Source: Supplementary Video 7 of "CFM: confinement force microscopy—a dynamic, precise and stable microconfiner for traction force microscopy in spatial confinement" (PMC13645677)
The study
The authors build a motorised device that holds live cells between two parallel polyacrylamide gels at a chosen, adjustable gap, and image them while measuring the forces they exert on the gel.

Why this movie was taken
It is one of several demonstrations of the device on different cell types, here an immune cell between two gels of unequal stiffness. The cell is a neutrophil, in this study differentiated from mouse HoxB8 cells expressing Lifeact-EGFP. Green is labelled GFP-Act (actin); red is fluorescent beads on the gel surfaces. The drawing gives the top gel as 1.2 kPa, the bottom gel as 114 kPa and the gap as 9 µm. Left panel: 3D side view with both gel surfaces, scale bar 20 µm. Middle and right panels: green channel only, apparently top views at two heights (perhaps near the top and bottom gels; not confirmed). Spinning-disk microscopy, 37 °C. Frame interval not known. The file opens with a title card.

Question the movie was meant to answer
How do the position and shape of a neutrophil between a soft and a stiff gel behave over time?

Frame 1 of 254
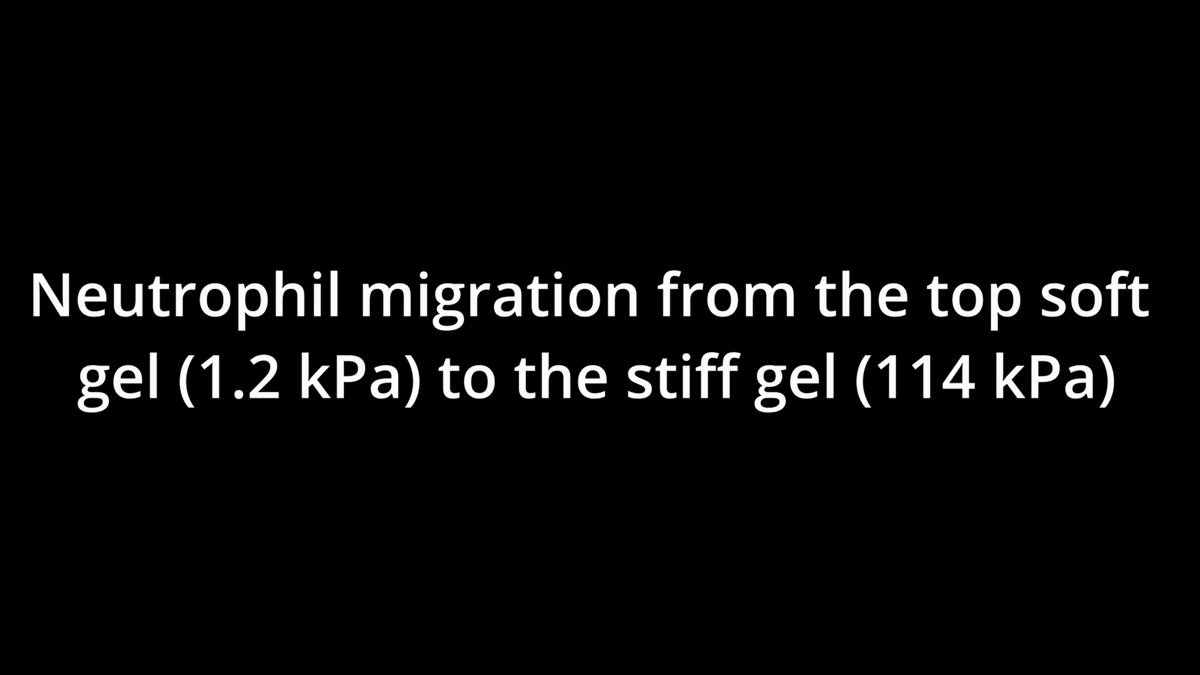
A neutrophil, differentiated from mouse HoxB8 progenitors, is to be held in a 9 µm gap between a soft gel (1.2 kPa, above) and one roughly a hundred times stiffer (114 kPa, below). Neutrophils elsewhere are known to crawl as fast amoeboid cells: Arp2/3-driven actin polymerisation pushes out a leading edge, while myosin II contracts the cortex and pulls in the rear. Confinement lets such cells gain traction from opposing surfaces, with less reliance on strong integrin adhesion, and their lobed, deformable nucleus helps them pass through tight tissue spaces. Lifeact-EGFP binds filamentous actin, so it should report protrusions and cortex, while beads mark the gel surfaces and would shift where the cell deforms them, far more readily on the soft side.

The experiment asks which surface the cell occupies and how its shape changes with contact. A move toward the stiff gel could reflect stiffness sensing, in which firmer anchorage favours stronger grip, but random exploration, gravity or differences in surface ligand could also produce it, and one cell cannot separate these.

No cell is visible yet: this frame is only a title card, announcing migration from soft to stiff gel. The neutrophil's starting position and polarity therefore remain to be seen.

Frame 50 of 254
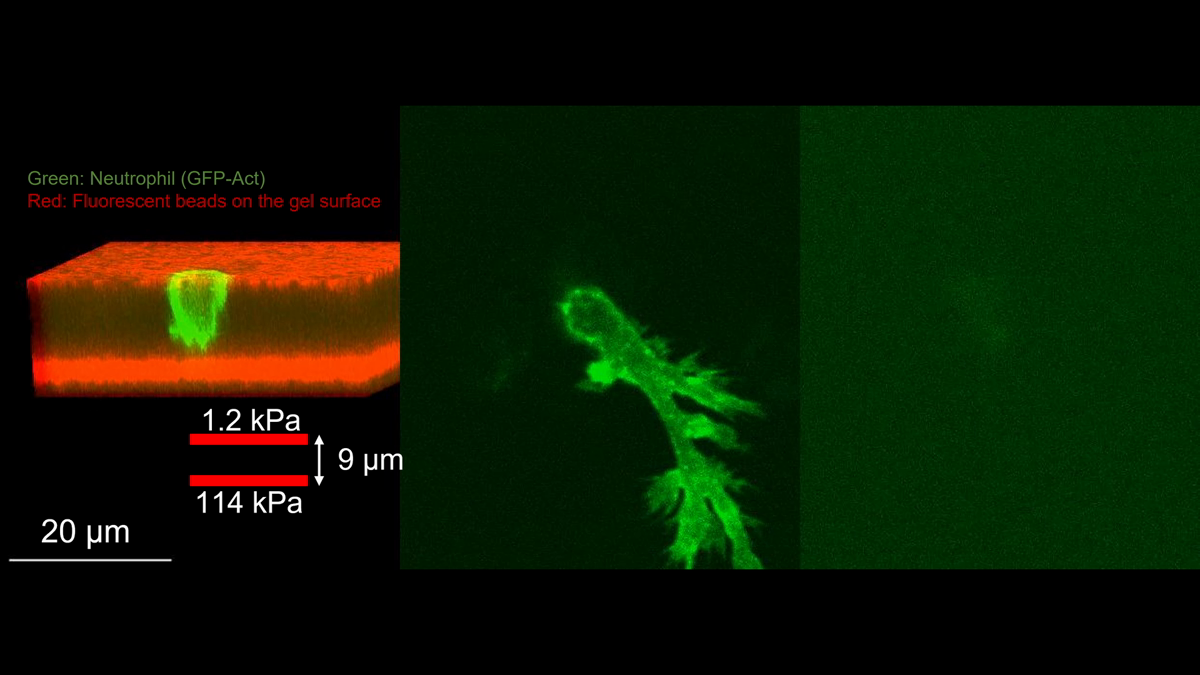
The neutrophil begins on the soft gel, with one end of its body hanging down into the gap and stopping just short of the stiff surface. One height shows crisp F-actin and the other only a trace of haze, as expected if the upper plane lies at the soft gel and the lower plane at the stiff gel the cell has not yet reached.

Lifeact outlines a polarised cell at the soft gel. Its smooth, rounded end has a thin cortex around a dimmer interior, where cytoplasm and nucleus would lie; the rest, roughly 30 µm long and running out of the field, carries ragged, spiky actin-rich protrusions. These are probably Arp2/3-built sheets with bundled ribs. The side view cuts through the smooth end, so that end is the part hanging in the gap, while most of the spiky footprint lies outside the cut. It could be a contractile rear or a body about to leave the surface; one time point cannot show direction of travel. Actin is also dense at the ragged lower tip, so the cell may be probing across the gap. Stiffness cannot be guiding it by touch unless fine processes, unseen here, already reach the stiff gel.

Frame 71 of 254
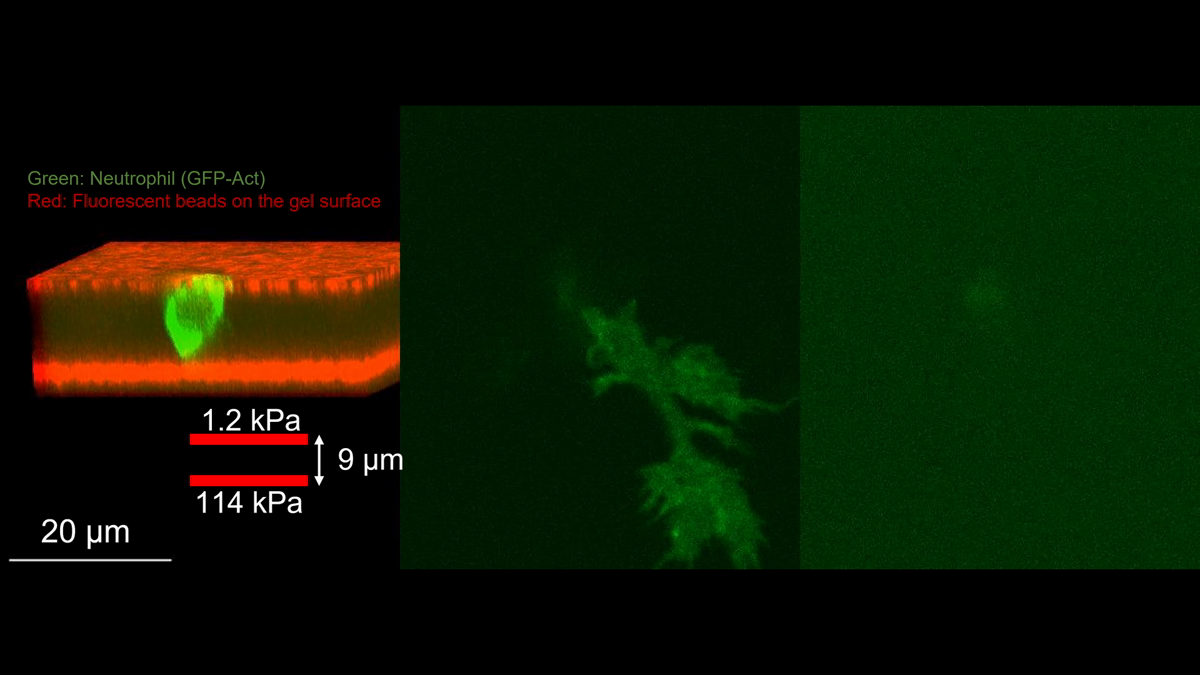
The neutrophil is lowering its smooth end from the soft gel into the gap while the spiky part of its footprint keeps hold. That end's cortical outline slips out of the soft-gel plane, leaving a faint haze, and almost directly beneath it a compact, dim Lifeact spot 2–3 µm wide appears near the stiff gel, then weakens and blurs. In side view, which runs two time points behind the two planes, the lower tip first shortens, then extends as a blunt point to the edge of the stiff gel's bead layer; this is the same approach that the spot marks. The tip therefore looks like a probe that reaches across and is already backing off. Because the spot stays dim, a near miss or brief touch fits better than a settled foothold.

The soft-gel footprint keeps its area, about 330 µm² within the field, and its spiky lobes, while one flank broadens into a sheet. Its Lifeact brightness falls by about half, through actin loss, early bleaching or both. The lobes probably anchor the cell while cortical contraction or new polymerisation drives the body downward.

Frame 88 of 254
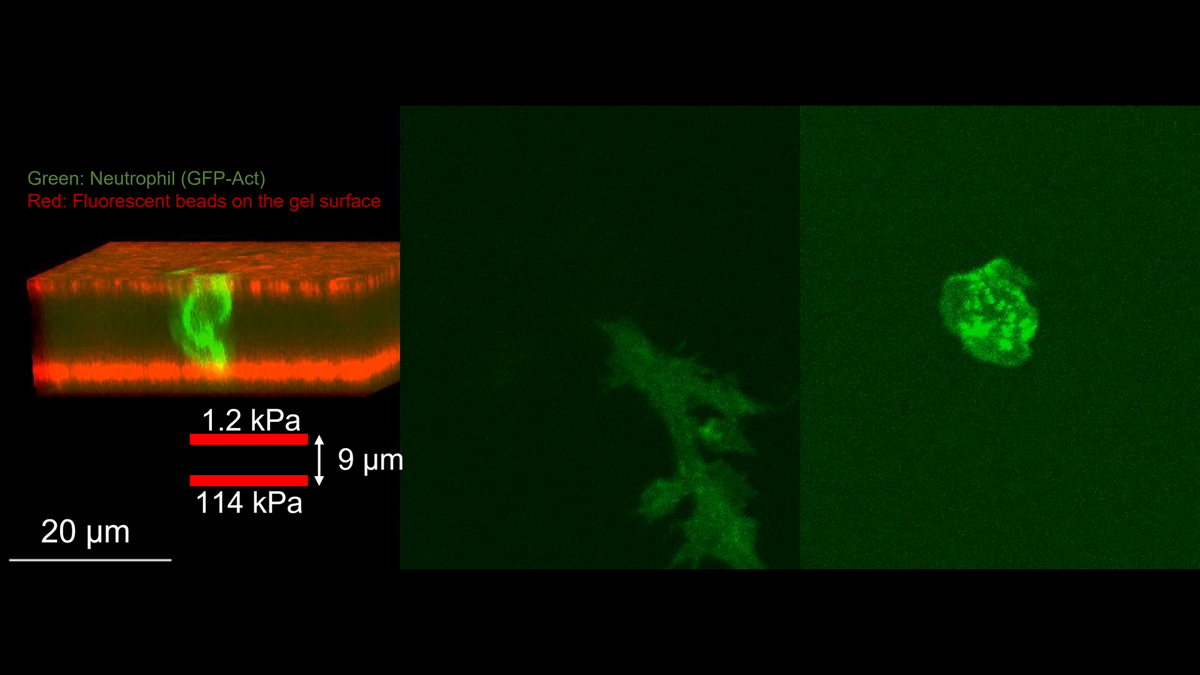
The neutrophil now establishes a foothold on the stiff gel while still holding the soft one, so it spans the gap. At first Lifeact near the stiff gel stays a faint blur, while a short actin streak lingers at the soft gel where the smooth end had been, probably the body's last contact there, and then vanishes. A compact, intensely actin-rich patch with a small spike appears abruptly beneath the body, becomes two dense lobes and spreads from about 5 to 11 µm wide, more than tripling its area in two further time points. The side view, still two time points behind, shows how it got there: the tip pulls back, a thin actin strand reaches down, and the strand widens into contact.

As the patch spreads, its dense actin breaks into scattered foci inside a thin, ruffled rim. Arp2/3-driven polymerisation probably spreads the rim; the foci could be podosome-like contacts, or resemble the WASP-generated foci that T cells build where they meet an activating surface (PMC4355629). On the soft gel, the footprint loses about a quarter of its area, mainly at the end nearest the body, but does not dim further, so transfer is incomplete. Rapid spreading after contact is compatible with firmer anchorage, but any adhesive surface might trigger it.

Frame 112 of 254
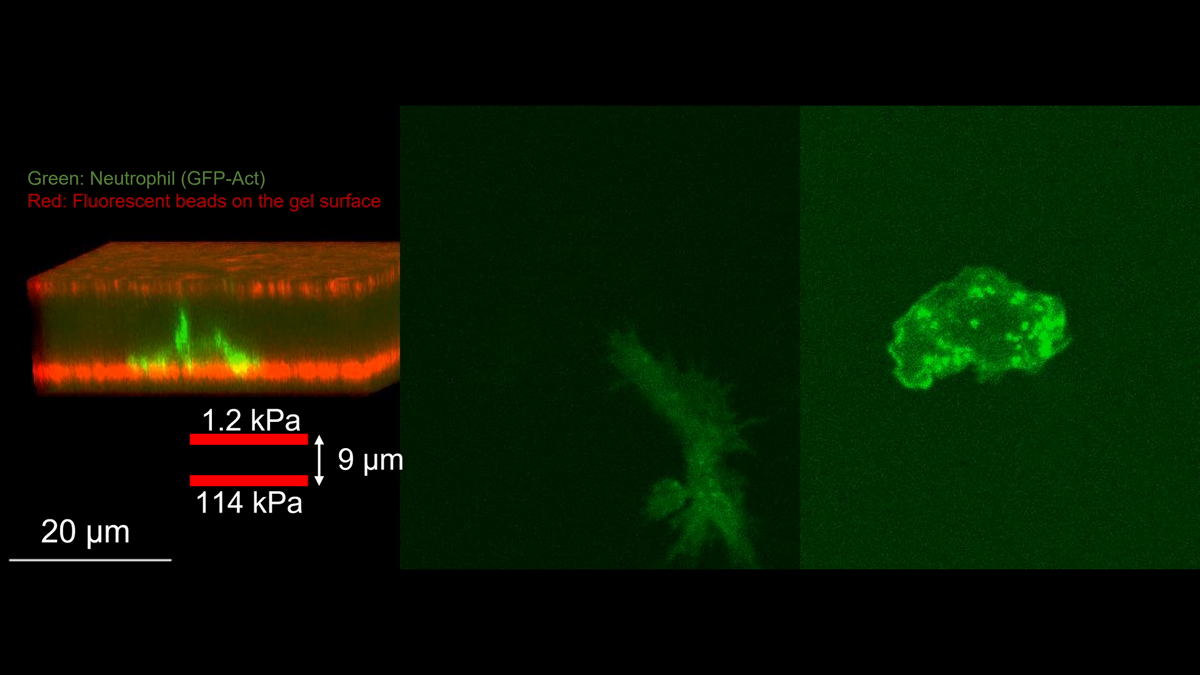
The neutrophil now shifts most of its visible actin onto the stiff gel, completing much of the transfer. In side view, two time points behind the planes, it first spans the gap as a column, then its upper connection leaves the section and the body settles into a low, broad shape with actin peaks projecting partway up, probably ruffles or cut cortical walls. Its stiff-side footprint stays roundish at first, then sends lobes out on opposite sides and becomes elongated, roughly doubling in area to about 180 µm².

Actin foci keep rearranging and increasingly gather near the two ends, leaving a sparser centre. Opposing protrusions suggest competing Arp2/3-driven fronts, so spreading has not yet settled into one clear direction of crawling.

The soft-gel footprint narrows and its near end draws away from the landed body, while transient puncta show that its actin still remodels. It began as one outline with the smooth end that came down, so it is probably the same cell's trailing part, joined outside the section, although a second cell lying against the first cannot be excluded. Preference for stiffness remains unproven.

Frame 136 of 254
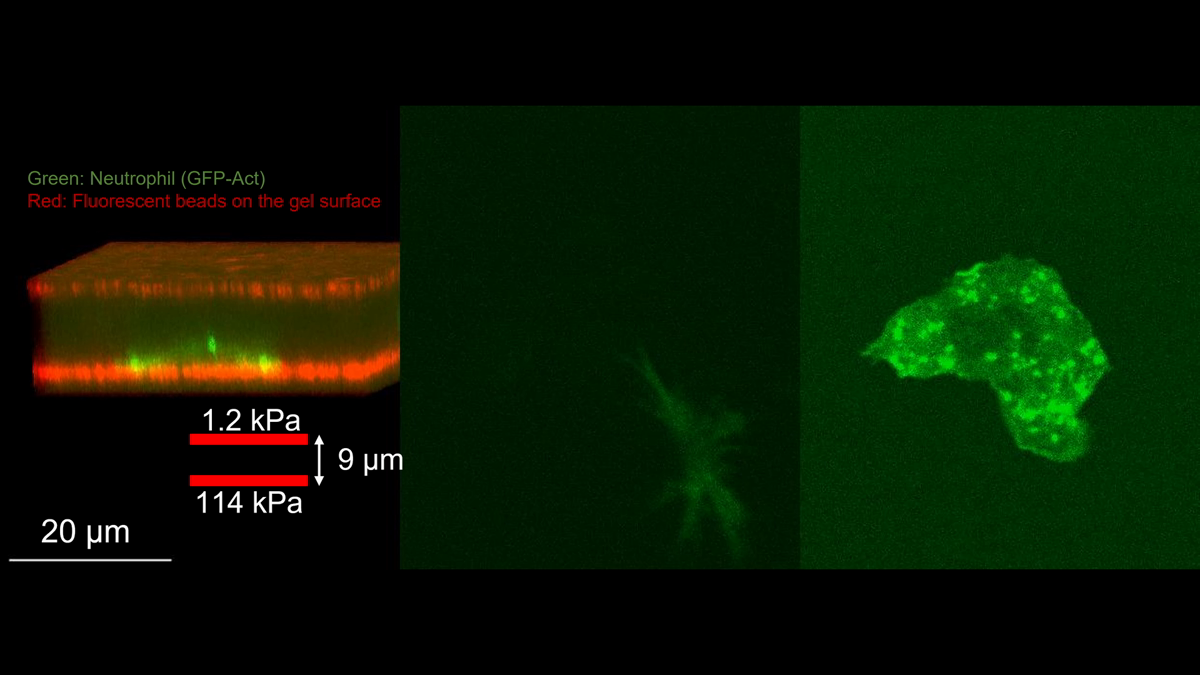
The neutrophil is now flattening and spreading on the stiff gel, and one protrusion is starting to dominate. In side view its tall actin peaks sink to a low layer, while the stiff-side footprint grows from about 180 to 310 µm² and widens into a triangle with a concave edge between two competing ends. One end forms a small rounded lobe, which then narrows to a point. The other advances, condenses into a dense actin patch, then pushes out a broad lobe around the corner, its rim smooth and thin. This suggests repeated collapse and regrowth of Arp2/3-driven fronts, perhaps with myosin tension holding the concave edge.

The foci keep rearranging and enter the new lobe, so they do not mark only fixed anchorage. The dimmer centre may be where the nucleus lies.

On the soft gel, sheets withdraw, leaving a thin-armed remnant that dims by about a third while the stiff-side actin keeps its brightness, so bleaching is not the main cause. The new lobe extends toward and partly beneath this remnant. A link between them could not be seen, because the side view cuts through the cell beside the remnant and only briefly catches an actin spot at the soft gel.

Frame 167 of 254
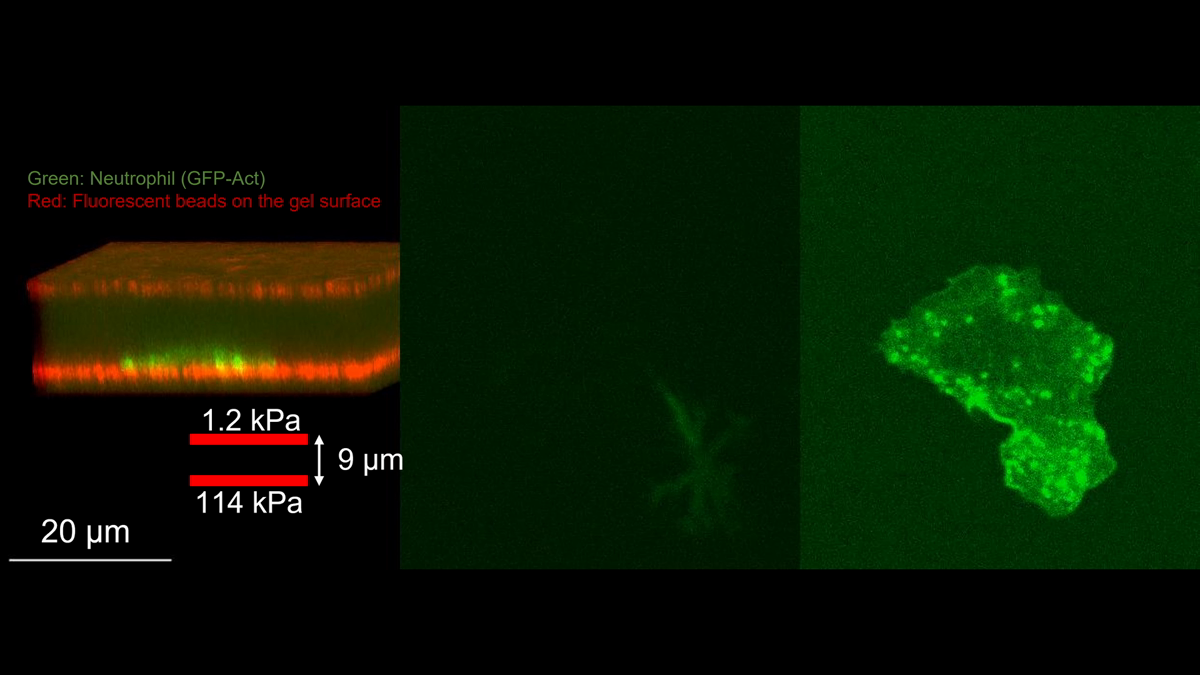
The neutrophil keeps pushing its dominant lobe across the stiff gel, but has not yet crawled off as a whole. The lobe pinches to a narrow finger, then quickly swells into a rounded bulb with a smooth, focus-poor rim. Actin foci next crowd up to its edge as the outline turns angular, so the thin front seems to advance first and foci assemble or move in behind it. Later changes mostly reshape the lobe, with only modest further advance, which suggests a front that stalls and restarts.

The main body stays broad and its opposite end remains extended, so no clear rear has formed and the added lobe enlarges the footprint by about a fifth. Foci thin out over its dim centre and gather toward the margins, while a dense actin band lines the concave edge at the lobe's neck, where myosin tension is plausible but unmeasured.

Side-view actin peaks flatten further, consistent with settling on the stiff gel. The soft-gel remnant thins to fading arms while the stiff-side actin stays as bright, so it is probably withdrawing or leaving focus rather than simply bleaching. The lobe now underlies about half of it; the side view does not cut through that region, so whether the two are joined is unknown.

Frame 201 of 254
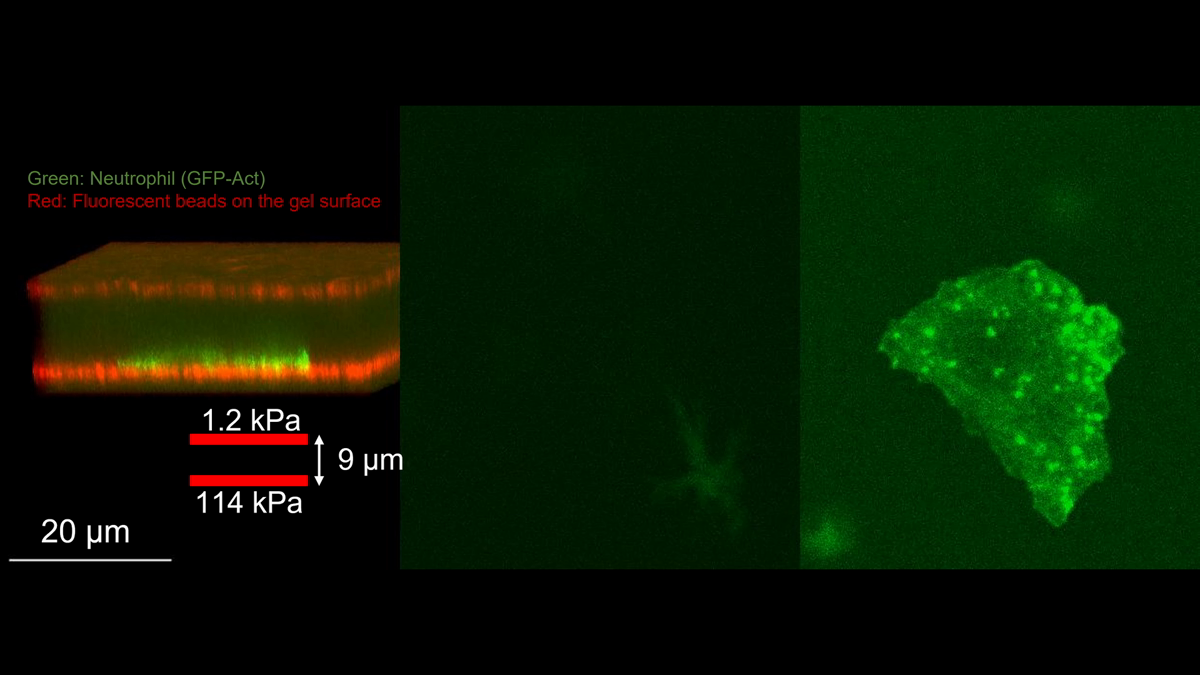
The neutrophil has let its dominant lobe merge back into the body and is shifting actin assembly to the opposite flank, still without crawling off the stiff gel. The lobe tapers to a point while the neck's concave edge fills in. There, dense actin breaks into foci, throws up a brief curled ruffle, masses into a patch that bulges outward behind a smooth rim, then shrinks to a short band and disappears, leaving a straighter, focus-poor edge. That edge was therefore at least partly protrusive, so tension alone does not explain it.

Across the cell, a spiky corner persists, and foci then line that flank and pack densely into the corner, with a matching actin peak at that end in side view. Fronts probably compete for Arp2/3 activators or membrane, so polarity remains unsettled, although the footprint still grows slightly, to about 420 µm².

Two blurred Lifeact patches appear away from the cell only at the last time point. They could be passing cells or debris out of focus, and say nothing about the origin of the soft-gel remnant, which has lost more of its arms.

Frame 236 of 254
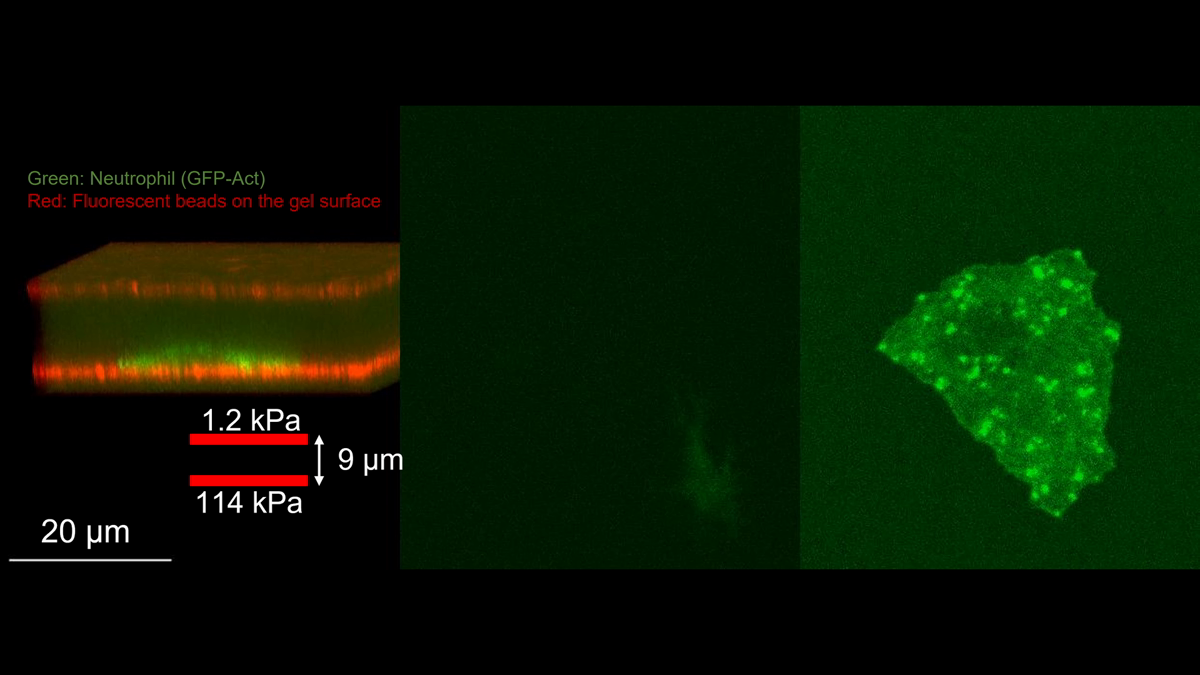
The neutrophil redistributes actin assembly among several corners and stays in place on the stiff gel, so it is remodelling its edge without polarising. The dense corner patch quickly breaks up, and its side-view peak falls. Beside it, a curled, actin-bright ruffle appears at a notch, which fills in as a new pointed corner that persists. The neighbouring flank then bulges behind a smooth, bright, focus-poor rim and straightens again, while foci gather for a time at the opposite corner before scattering through the triangular footprint. The shifting patches suggest short-lived Arp2/3 activity with local inhibition, while adhesion or membrane tension may hold the corners apart; none of these is measured. Spreading is nearly complete: the footprint levels off near 440 µm², and its centre shifts by less than about a micrometre.

The remnant at the soft gel loses its side arms and blurs, yet its total Lifeact signal falls by only about a tenth, so it is more likely rounding up or slipping out of focus than being lost. The two distant Lifeact patches vanish almost at once, as passing material would. The main cell's residence on the stiff gel fits stable adhesion, but does not prove stiffness preference.

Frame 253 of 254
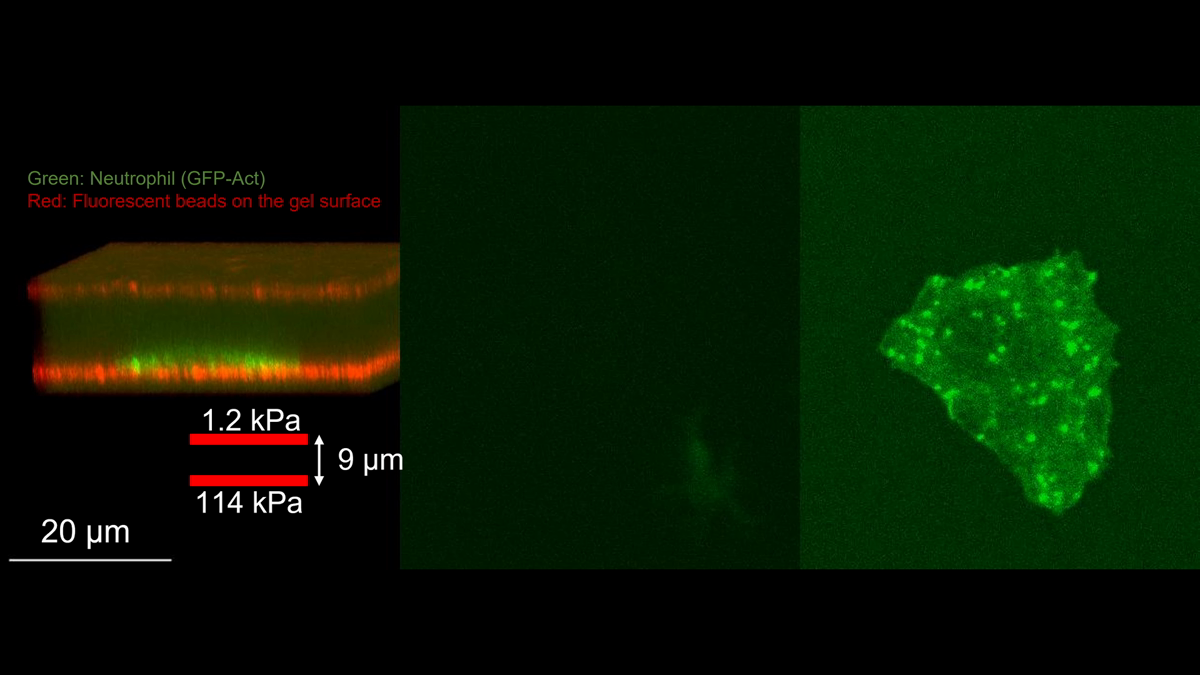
The neutrophil ends the movie still spread on the stiff gel, renewing its actin edge in small, short-lived bursts that do not add up to crawling. Dense actin gathers at one corner and along the long flank, which bulges outward behind a bright band and then falls back. The pointed corner at the end of that flank blunts as a shoulder swells, carries a brief bright ruffle and settles into an angle, while the far tip fills in its notch and rounds off with clustered foci. These bursts probably reflect local Arp2/3 activation that soon shuts off, with no stable front-rear axis to sustain one.

Only about a third of the foci have a counterpart within half a micrometre at the next time point, against roughly 15% expected by chance, yet the footprint holds its area near 440 µm², so adhesion probably does not depend on any single focus. They remain sparse over the dim centre, perhaps above or below the nucleus.

The soft-gel remnant shrinks further but persists outside the side-view section, so its origin stays unresolved. The main cell's actin did move from soft to stiff and stay there, but one cell cannot show that stiffness caused it.

